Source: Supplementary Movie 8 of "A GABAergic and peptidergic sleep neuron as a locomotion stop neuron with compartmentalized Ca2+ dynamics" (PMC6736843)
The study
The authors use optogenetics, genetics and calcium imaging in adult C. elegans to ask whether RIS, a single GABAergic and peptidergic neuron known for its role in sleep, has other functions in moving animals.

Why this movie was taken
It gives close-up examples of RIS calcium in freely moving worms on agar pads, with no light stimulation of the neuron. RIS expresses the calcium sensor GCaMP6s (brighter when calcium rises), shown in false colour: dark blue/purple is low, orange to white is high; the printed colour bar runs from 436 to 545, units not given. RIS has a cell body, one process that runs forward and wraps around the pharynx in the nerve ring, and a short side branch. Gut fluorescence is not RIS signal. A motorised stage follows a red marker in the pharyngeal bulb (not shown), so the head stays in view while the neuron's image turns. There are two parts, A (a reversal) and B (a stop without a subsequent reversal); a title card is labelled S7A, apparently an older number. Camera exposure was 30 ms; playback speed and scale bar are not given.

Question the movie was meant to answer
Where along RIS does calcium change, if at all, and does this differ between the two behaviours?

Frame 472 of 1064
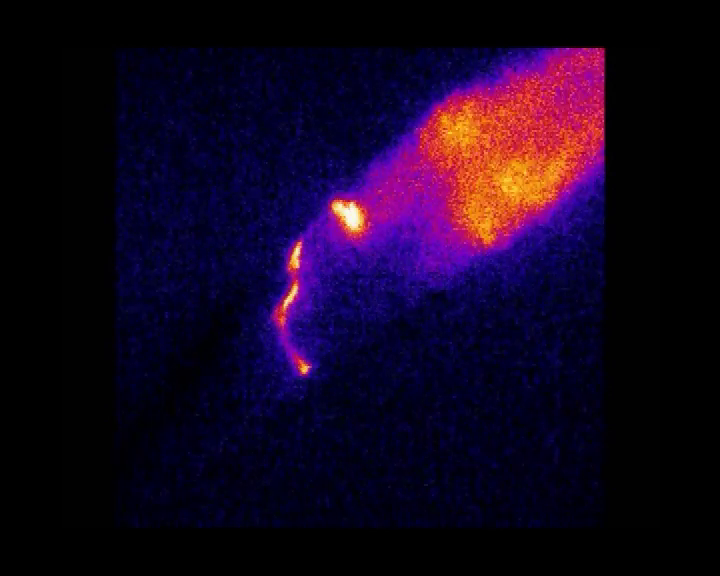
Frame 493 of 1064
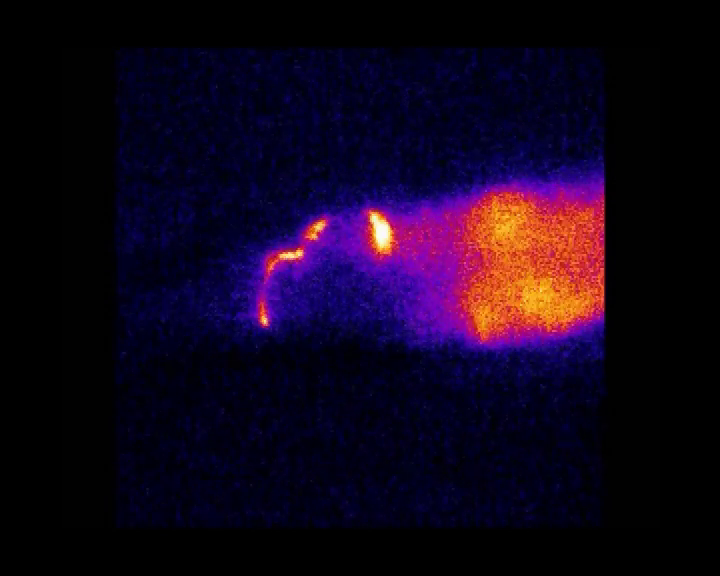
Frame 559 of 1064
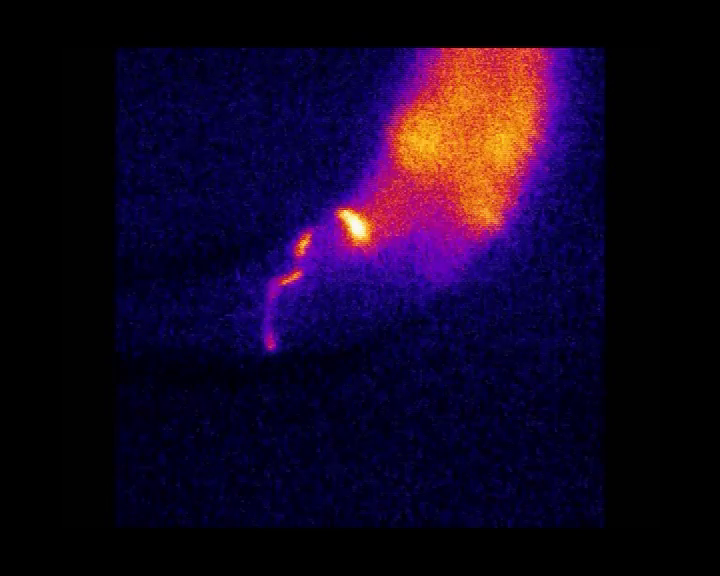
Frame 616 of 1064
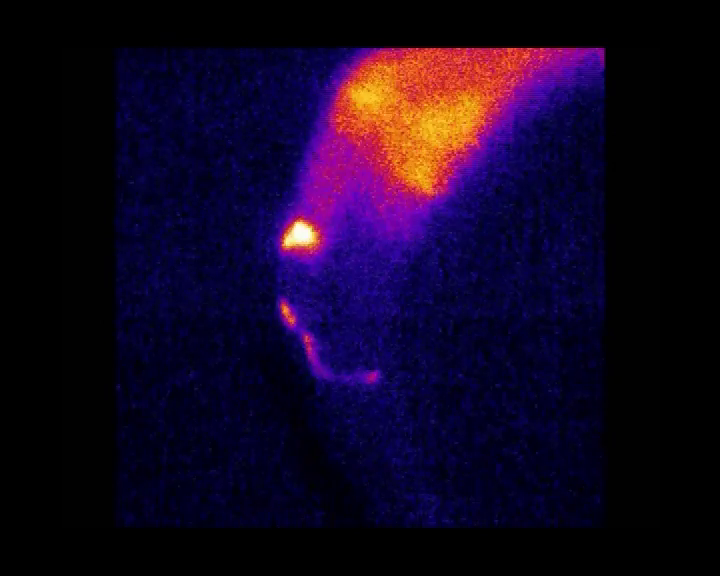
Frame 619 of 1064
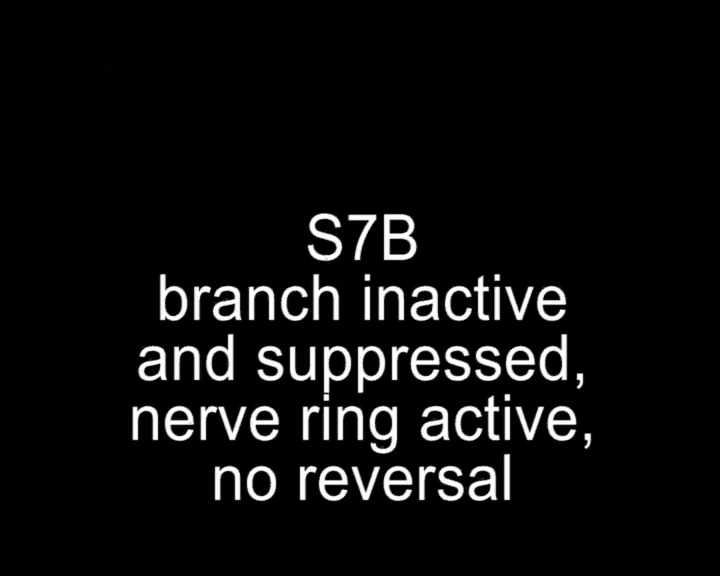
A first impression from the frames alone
The apparent reversal starts while ring calcium is falling. Seen: the neurites are strongly bright through the near-fixed posture up to about frame 423. By frame 472 the ring stretch is dimmer, and it keeps fading through 493-559, when the front begins to retrace the path of the gut. The plateau therefore matches the pause, and backward movement follows on the downslope. Known: GCaMP6s decays slowly, so the true calcium fall probably began earlier than displayed. Inference: RIS may hold the stop, and the reversal may be released when inhibition ends or command neurons rebound. This differs from the title card, where activity drives the reversal, although calcium persisting near the cell body keeps that reading possible.

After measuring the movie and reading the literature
Worm backs up around its stop-neuron calcium peak
In one clip a worm holds still while its RIS "stop" neuron is bright and then backs up around the end of the bright phase, so most of the backing up happens while the signal fades; the paper already reports this pattern and plots what looks like the same event, and which comes first cannot be settled from the clip.

The tests that would decide cause, silencing RIS at the end of its plateau and removing sensor lag, cannot be run on these movies. What follows is timing in one event of one worm, plus Movie 7.

RIS is a single neuron that can halt a crawling worm. The first reader saw its nerve-ring process bright while the worm was still, and proposed that backing up begins as calcium falls, like a brake being released.

The signal is real. Ring brightness climbs in three steps, holds near 555-563 units to about frame 440 and declines to 281 by 560-580, while the gut stays flat. The reversal is real: bends of the head lead the gut before the stop, and the gut leads afterwards.

The order at onset is not resolved. Movement begins at about 423-431 with the ring near its maximum, well before the reader's 472-493. Yet the smoothed ring peak is at 415-421 in five of five measures, slightly earlier than movement, and a clear fall comes only at 453-483, depending on the measure. My trace matches Fig. 5d, probably the same event (r 0.966; control fits up to 0.90). There velocity turns negative about 0.4 s before the calcium peak, with perhaps 0.2 s reading error.

Other data split. Against release: mean calcium over 75 reversals is still rising at zero velocity, and in two of two large Movie 7 reversals a first backward dip precedes the rise. For release: the main backward phase in those two starts at or just after the peak, and reversals surge when photostimulation of RIS ends (n = 35). A third, tiny backward episode starts during the rise.

The paper already says that calcium rises stepwise as the animal slows, that reversal follows, and that calcium drops during the reversal. It also offers rebound in text and reviewer reply. The nearest other paper opened, PMC7053779, places brief RIS activation at the forward-to-reverse transition.

Seen: a stop on the plateau and a reversal mostly on the downslope, in this event and in both large Movie 7 reversals. RIS holding the stop is inferred here but supported by the paper's photostimulation. Untested: release, branch drive or co-recruitment as the cause of the reversal. The branch and the stop-only control in part B could not be measured reliably. The finding is ordinary and already in the source paper.

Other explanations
1) Release or rebound when RIS output ends: about 0.25 (raised). For: in wild type (n = 35) the backward fraction jumps after light-off (Fig. 4a); long reversals after but not during photoactivation (Fig. 1e, N = 40, a check, after touch); authors suggest rebound; the smoothed ring peak comes before movement here; main backward phase at or after the peak in 2 of 2 Movie 7 reversals; sensor lag could hide an earlier fall. Against: in Fig. 5d velocity turns negative before the fall (1 event); over 75 reversals mean calcium still rises through zero velocity (Supplementary Fig. 5A); first dips precede the rise in 2 of 2; RIS-ablated worms make fewer long reversals (Fig. 1f), which fits release and drive alike.
2) Drive by the branch (title card): about 0.3. For: branch boxed at reversal onset in Fig. 5d; branch rise in 11 reversal-paired events, none in 22 unpaired (Fig. 7a,b). Against: correlational; reversals also occur without RIS activity. My own branch measure failed, so it is untested here.
3) Co-recruitment with the reversal circuit: about 0.42. For: dips before the RIS rise, 2 of 2; circuit model in PMC7053779. Against: ablation lowers long reversals and stops.
4) Geometry or display artefact: about 0.03. Against: flat gut. For: summed ring signal does not fall until 483, so part of the early dimming at 453-480 may be turning or spread of light.

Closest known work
PMC6736843 (source; opened): same phenomenon, probably the same event, and the same rebound suggestion. Left as new: nothing but the frame-level timing for this clip. PMC7053779 (opened at matching passages): locomotion circuit activates RIS briefly to pause at the forward-to-reverse transition; its "rebound" is RIS reactivation after RIS inhibition, a different thing. PMC8439659 (abstract excerpt only): population decoding of locomotion, not RIS-specific.

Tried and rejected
First soma tracker jumped to the gut after frame 230; discarded and replaced by one checked on overlays. Proximal/branch signal dropped and recovered with head rotation; not used. My first conclusion that the movie shows movement before the fall was withdrawn: five ring measures disagree on fall onset. Part B ring measure was contaminated by gut in some frames (406 to 531 at 925-941) and is not used, so the stop-only control was not tested. Movie 6 looks like a different recording from this event, as its posture keeps moving where Fig. 5d shows the stop (assumes frame rate). Searches returned no paper on reversal release at the end of intrinsic RIS activity; titles and abstracts only.

